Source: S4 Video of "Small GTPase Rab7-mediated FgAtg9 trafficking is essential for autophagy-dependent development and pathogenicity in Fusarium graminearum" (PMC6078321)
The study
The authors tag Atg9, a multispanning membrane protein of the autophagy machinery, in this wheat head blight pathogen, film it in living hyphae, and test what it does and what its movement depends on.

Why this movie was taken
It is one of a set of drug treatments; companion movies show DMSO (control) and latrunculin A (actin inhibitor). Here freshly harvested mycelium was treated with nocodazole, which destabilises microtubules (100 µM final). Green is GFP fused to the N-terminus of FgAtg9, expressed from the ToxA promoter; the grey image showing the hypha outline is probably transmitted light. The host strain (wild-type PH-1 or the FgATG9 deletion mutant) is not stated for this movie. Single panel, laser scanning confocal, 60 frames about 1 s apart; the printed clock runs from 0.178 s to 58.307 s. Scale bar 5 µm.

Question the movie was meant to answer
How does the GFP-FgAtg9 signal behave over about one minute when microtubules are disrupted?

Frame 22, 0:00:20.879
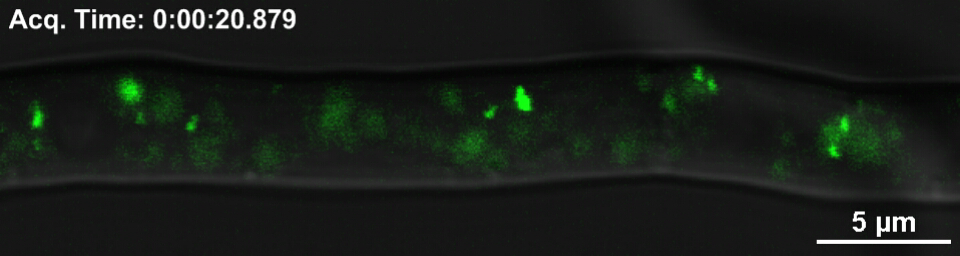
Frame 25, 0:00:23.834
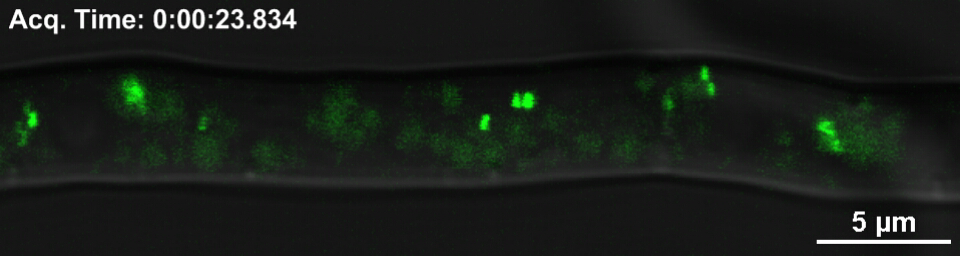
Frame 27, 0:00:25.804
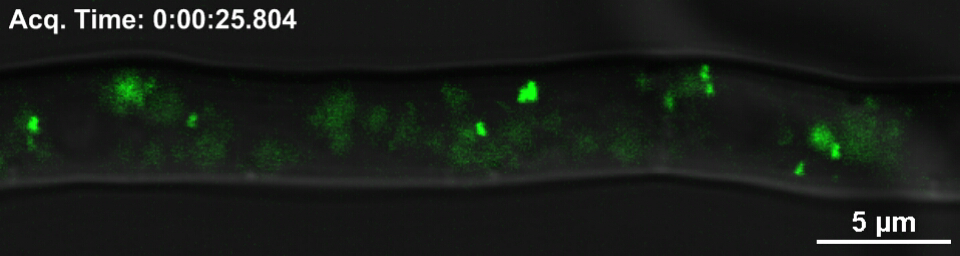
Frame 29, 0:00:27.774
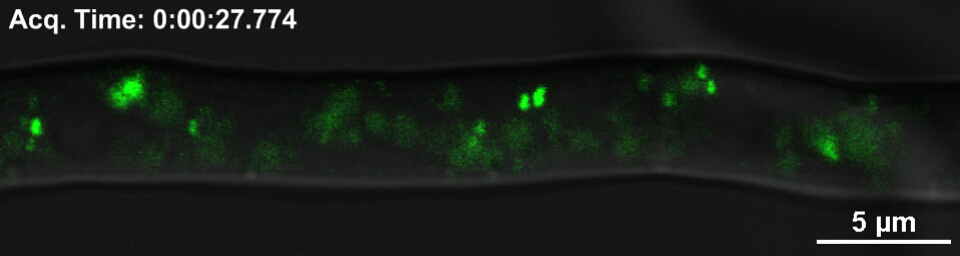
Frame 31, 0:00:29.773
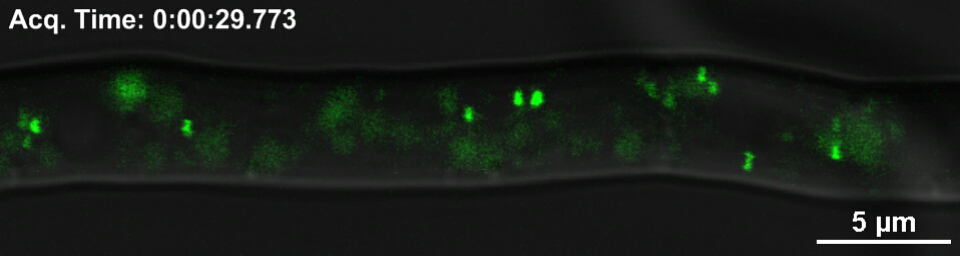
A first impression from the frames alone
An unequal FgAtg9 doublet acts as one extensible unit for about 40 s. Seen: a brighter right body and a weaker left body stay neighbours from about 16 s. They pivot, stretch to about 0.7 µm at 30 s and close at 32 s. They open to about 1 µm at 55-57 s and return to about 0.6 µm within a second. From the notes, their steps were correlated (about 0.8) from 22 to 52 s, unlike those of other puncta. Inference: an elastic tether, a thin membrane bridge, or a shared flexible scaffold such as an actin filament. The unequal brightness, kept through each stretch, argues against free mixing of FgAtg9, so two tethered compartments fit better than one continuous membrane. Chance re-encounter within a small cage remains possible, especially after 52 s.

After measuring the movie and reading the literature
Paired Atg9 spots in hyphae move together
In one fungal thread treated to disrupt microtubules, one pair of neighbouring bright spots of the autophagy protein Atg9 moved together for about half a minute at a spacing of about half a micrometre and then loosened; one lasting unequal pair in each of two companion movies moved together only weakly.

What cannot be settled comes first: this movie cannot show what joins the two spots. Bleaching one body, faster 3D filming or electron microscopy would be needed. I also did not count all close pairs, so how common they are is unknown.

In the nocodazole-treated hypha two bright GFP-FgAtg9 bodies lie close together near the upper cell edge. From frame 22 to 52 they travelled as a pair about 0.47 um apart, never more than 0.69, while each moved about 0.2 um per second. Their steps agreed far more than chance (pooled 0.67). Other puncta did not share the motion, the transmitted image moved by less than a pixel in x, and simulated independent pairs fitted the same way showed no correlation. Independent bodies in a simulated harmonic cage did not reproduce it. This strong co-motion was found in 1 of 3 fitted pairs.

Several measurements go against the first reading. From frame 52 the correlation is gone (-0.13), and over frames 17-60 it is 0.40. The opening to 1.07 um and return to 0.57 um are what unlinked neighbours could also give, so the return is not evidence of elastic recoil. The right body is not always brighter: around frames 34-41 it dims and blurs, probably leaving focus, and the ratio inverts, so brightness says little about shared membrane. A neighbouring pair at right gave -0.12 on poorer tracks. The one pair followed in DMSO (0.79 um, frames 1-29) and the one in latrunculin A (0.94 um, 58 s) stayed neighbours, but co-moved weakly along the hypha (0.37 and 0.24 pooled) and not across it. So a lasting unequal pair occurs without nocodazole and with the actin inhibitor, in one example each, while the strong co-motion did not repeat.

I favour two compartments moving with one shared structure or local flow (0.45) over a direct reversible link (0.25); one lobed membrane is possible (0.15), with no bridge visible by eye. They sit in a shifting group: three or four bodies at frames 9-17, a third in line at 52-54.

The paper plots this bundle in its S3 kymograph without comment; the passages read discuss overall mobility. The nearest papers opened show vesicles held to endosomes for timed kisses and yeast factors tethering Atg9 vesicles. What is left as new is a step correlation for one Atg9 pair in a hypha: a modest example of familiar behaviour, needing more pairs before it means anything general.

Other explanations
1. Common carrier or shared local motion, no direct link: about 0.45. For: x correlation exceeds y in all 3 pairs; latrunculin A pair has smaller steps (0.125, 0.052 um) and correlation 0.24. Against: third body does not co-move (-0.10, n = 14), but it is farther away, so this is weak.
2. Direct reversible tether: about 0.25. For: correlated steps, narrow spacing. Against: loss of correlation at 52-60; spacing up to 1.07 um.
3. One membrane with two lobes: about 0.15. For: Atg9 tubular-vesicular reservoirs are known. Against: no bridge seen by eye when apart (gap intensity not measured). Brightness difference is not evidence against it, because the ratio inverts.
4. Independent bodies in a cage: about 0.10 for 22-52, allowing for untested cage types; adequate for 52-60.
5. Artefact (drift, jitter, fit coupling): about 0.05.
Actin filament as the necessary link (a subset of 1 or 2): not supported as needed for a pair to last (1 latrunculin A pair, 0.94 +/- 0.09 um for 58 s), but untested for strong co-motion, which that pair lacks.

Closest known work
Nearest opened: PMC9359993 (passages): vesicles tether to sorting endosomes for timed kisses, about 1 Hz filming; worm and HeLa, no Atg9. PMC6687201 (tether passages): yeast Atg11 and Atg17 tether Atg9 vesicles; same protein, but at autophagosome initiation, not two resolved bodies 0.5 um apart. What is left as new: step correlation measured for one Atg9 pair in a hypha.
PMC6078321 (opened): same movie; kymograph only.
PMC13534743 (opened): yeast Atg9 vesicles of 30-60 nm diffuse; immobile puncta are Golgi/endosomes.
PMC4991497 (opened): mammalian Atg9 reservoir tubulates and fissions; cites yeast tubular-vesicular reservoir.
PMC8186482 (opened): late endocytic organelles joined by about 25 nm tethers or hourglass pores; too short to span 0.5-1 um unless the bodies are large.
PMC4729957 (abstract only): Atg1 complex tethers Atg9 vesicles in vitro.

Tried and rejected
Drift and jitter (the first test in a check included fixed scale text and was discarded). A check failed on a software argument; rerun as a check. Fit-induced correlation (synthetic fits began near the true positions). Harmonic shared cage with left/right sorting. Removing the largest shared jump: correlation remains, lower. Stable brightness ratio and unit persisting to frame 60: rejected. Nearest-peak tracks of the other puncta have gaps and identity jumps, so their near-zero values support but do not decide. Not done: a count of all close pairs, and the rate of chance pairs.

